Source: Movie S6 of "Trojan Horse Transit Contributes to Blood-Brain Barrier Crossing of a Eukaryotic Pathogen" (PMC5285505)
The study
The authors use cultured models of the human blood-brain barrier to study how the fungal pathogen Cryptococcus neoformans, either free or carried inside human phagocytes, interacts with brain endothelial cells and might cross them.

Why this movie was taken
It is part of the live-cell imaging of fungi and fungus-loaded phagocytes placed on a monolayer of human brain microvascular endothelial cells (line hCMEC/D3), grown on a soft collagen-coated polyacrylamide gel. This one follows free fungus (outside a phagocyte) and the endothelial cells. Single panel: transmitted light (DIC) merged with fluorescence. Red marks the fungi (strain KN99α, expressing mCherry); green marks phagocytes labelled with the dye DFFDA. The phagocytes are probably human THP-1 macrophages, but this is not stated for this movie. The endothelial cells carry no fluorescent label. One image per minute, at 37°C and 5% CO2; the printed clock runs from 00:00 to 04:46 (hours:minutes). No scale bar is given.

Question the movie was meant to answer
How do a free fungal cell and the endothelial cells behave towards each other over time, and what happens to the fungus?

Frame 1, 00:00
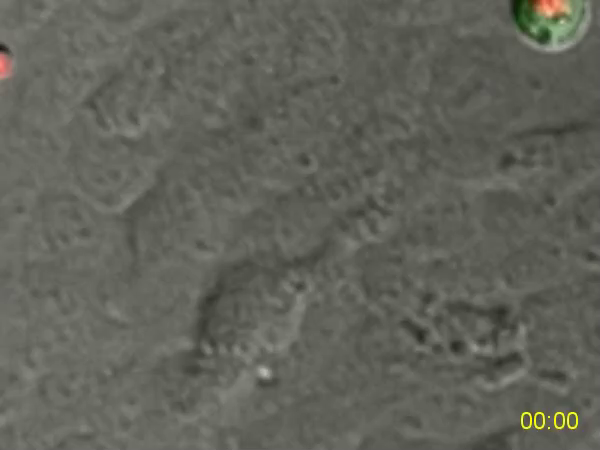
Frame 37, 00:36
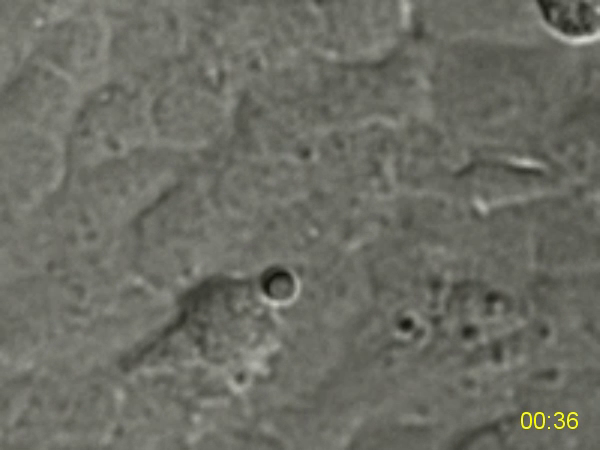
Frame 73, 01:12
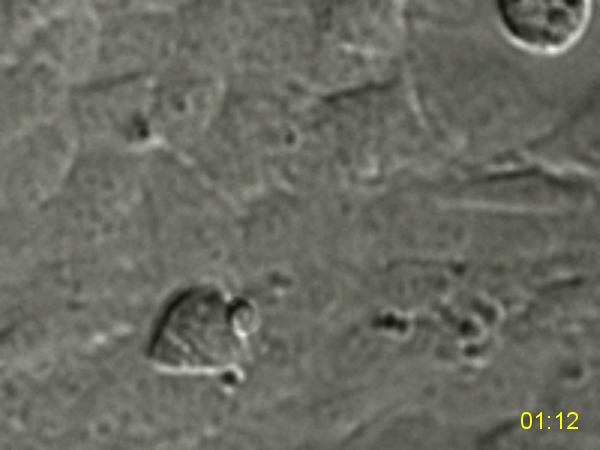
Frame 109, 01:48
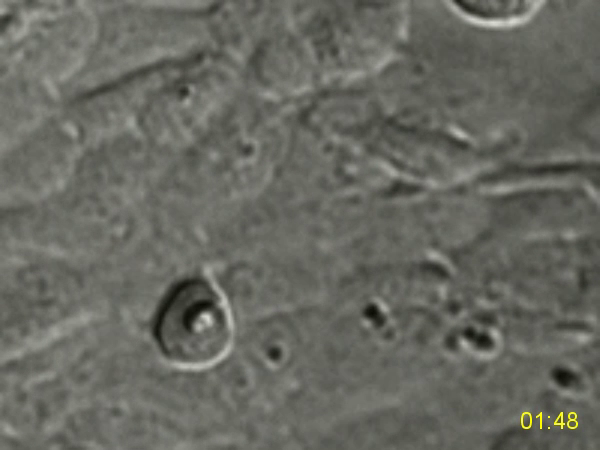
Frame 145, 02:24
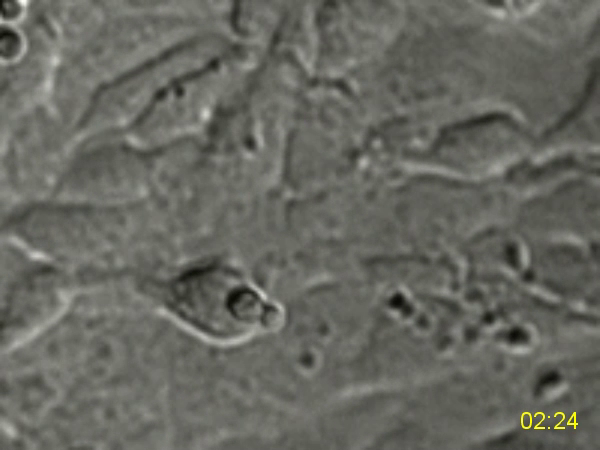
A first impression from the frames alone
Yeast appears to be retrieved along a retracting cell process. Seen: the drifting yeast stops near the tip of the host's tapering process (00:16-00:18), then moves back toward the cell body as the process shortens. A fine line still runs beyond it at 00:24. The return opposes the direction of free-yeast drift. Known: in other cells, filopodia and similar processes retrieve bound particles by retraction or retrograde actin flow. Inference: the endothelial cell may actively retrieve a bound yeast, unlike the passive, flat uptake surface usually pictured. Capture on a process already retracting is the simpler alternative.

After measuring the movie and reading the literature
Yeast moves inward on a shortening cell arm
In one event, a drifting yeast stops on an arm of a cell in a brain blood-vessel layer and moves back towards the cell body; the arm had shortened once before the yeast came, then paused, so whether the cell actively pulled the yeast in is untested.

Limits first. This is one yeast on one process of one cell. The tests that would separate retrieval from passive carriage (retraction with and without contact, tip and yeast resolved after contact, an actin label or inhibitors) could not be run on this movie. Cause and mechanism are untested.

What is seen. A yeast drifts in at about 49 px/min, meets the flank of a raised, spindle-shaped cell at about 00:06 and slides outward along it at about 18 px/min. By 00:13-00:15 it sits on the tapering process. It then reverses: over frames 17-41 it moves 66 px towards the cell body, 5.2 px/min over frames 16-26 and about 1 px/min later. Background shifts are too small to produce this. The observation stands, with one correction: a fine line stays outside the yeast, so it is not at the very tip.

Is it retrieval? The evidence is mixed. In stabilised frames the dark front of the process withdraws 8-10 px/min over frames 2-7, while the yeast is 144-348 px away. So this process shortens without a yeast on it, and faster than the yeast later returns. But the front is nearly still over frames 7-13 and shortens again around frames 14-17, when the yeast lodges. Two patches on the far process also barely moved before contact. The pause removes the simple reading of one continuous retraction that swept the yeast along. Episodic shortening of a cell that is rounding up remains likelier (about 60%): the yeast-free tail shortens too, the cell is round by about 01:25-01:29, and a non-yeast particle lodges on another edge. Contact-triggered pull is about 22%, surface flow about 12%.

Identity. The host shows no green above background at frames 1, 3 and 5 while the labelled phagocyte does. This fits the authors' endothelial reading, but there is no endothelial marker.

Repeats. 0 of 5 other movies showed a comparable case; they were surveyed, not tracked.

Print. The legend already says the yeast is 'captured and engulfed by an hCMEC'; the passages read do not mention the process. The nearest result opened is Shigella capture by epithelial filopodia that retract to the cell body; HPV-16 travels inward on filopodia and retraction fibres. For Cryptococcus on brain endothelium I found static images and a fixed-sample claim that uptake is passive. What is left as new is the pairing of organism and cell, once.

Next test: process retraction rates with and without yeast or bead contact, with actin and membrane labels.

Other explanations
1. Active retrieval triggered by yeast contact, ~22%. For: shortening resumes around lodging after a pause; the return opposes the earlier drift; uptake follows. Against: the same process had already shortened, faster, before any contact; one coincidence in time.
2. Constitutive retrograde surface flow along the process or a retraction fibre, ~12%. For: the fine line stays outside while the yeast moves in. Against: the process itself shortens in the same minutes; the line may be a left-behind fibre or a neighbour's edge.
3. Medium flow, stage or gel drift, ~3%. Against: 66 px return, with the yeast staying beside one cell while net median background shift is under ~10 px.
Remaining ~3%: other.
Separate identity question: the host could be an unlabelled or bleached phagocyte, ~5%. Its green and red signals equal background at frames 1, 3 and 5 (8.0/7.0) while the labelled phagocyte reads 32-37 green. A raised host red signal at frame 240 (21.9) likely comes from adjacent yeast in the box (inference).

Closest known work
Nearest: PMC5398735 (opened): its introduction says Shigella is captured by pre-existing epithelial filopodia that retract and bring the bacteria to the cell body. Same sequence; bacterium, epithelial cell and thin filopodia. What is left as new is only the pairing: one Cryptococcus yeast on a broad process of a presumed hCMEC.
PMC5285505 (opened): same movie, reports capture and engulfment, not the process.
PMC2518865 (opened): HPV-16 moves to the cell body along filopodia and retraction fibres of HeLa cells, with actin drugs tested.
PMC3791455 (opened): cites filopodia of fibroblasts and macrophages pulling targets inward (Kress 2007, not opened), but saw no inward movement of surface-bound E. coli.
PMC3328471 (opened): hCMEC/D3 and bEnd3 internalize live and heat-killed Cryptococcus at similar rates, called passive; no capture dynamics in the passages read.
PMC12926436 (opened): TEM of brain endothelial cells with ruffles and microvilli engulfing Cryptococcus; static.

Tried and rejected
- My first version said contact neither started the retraction nor changed it. Withdrawn: a check shows a near-still front at frames 7-13 and shortening again around lodging. I had wrongly described the front as unusable after frame 8; at the strictest threshold it is usable to about frame 13.
- Texture-SD front: background too textured, threshold met at the far end in nearly every frame.
- Patch tracking on the process before contact: equivocal, far patches nearly still; the matcher may have locked on the static background. Reported as evidence against.
- Small-particle track after about frame 25: jumps, not used.
- Linking later red yeasts: median step 0.7 px, larger steps in mixed directions, a few false links on the host; no second event established.

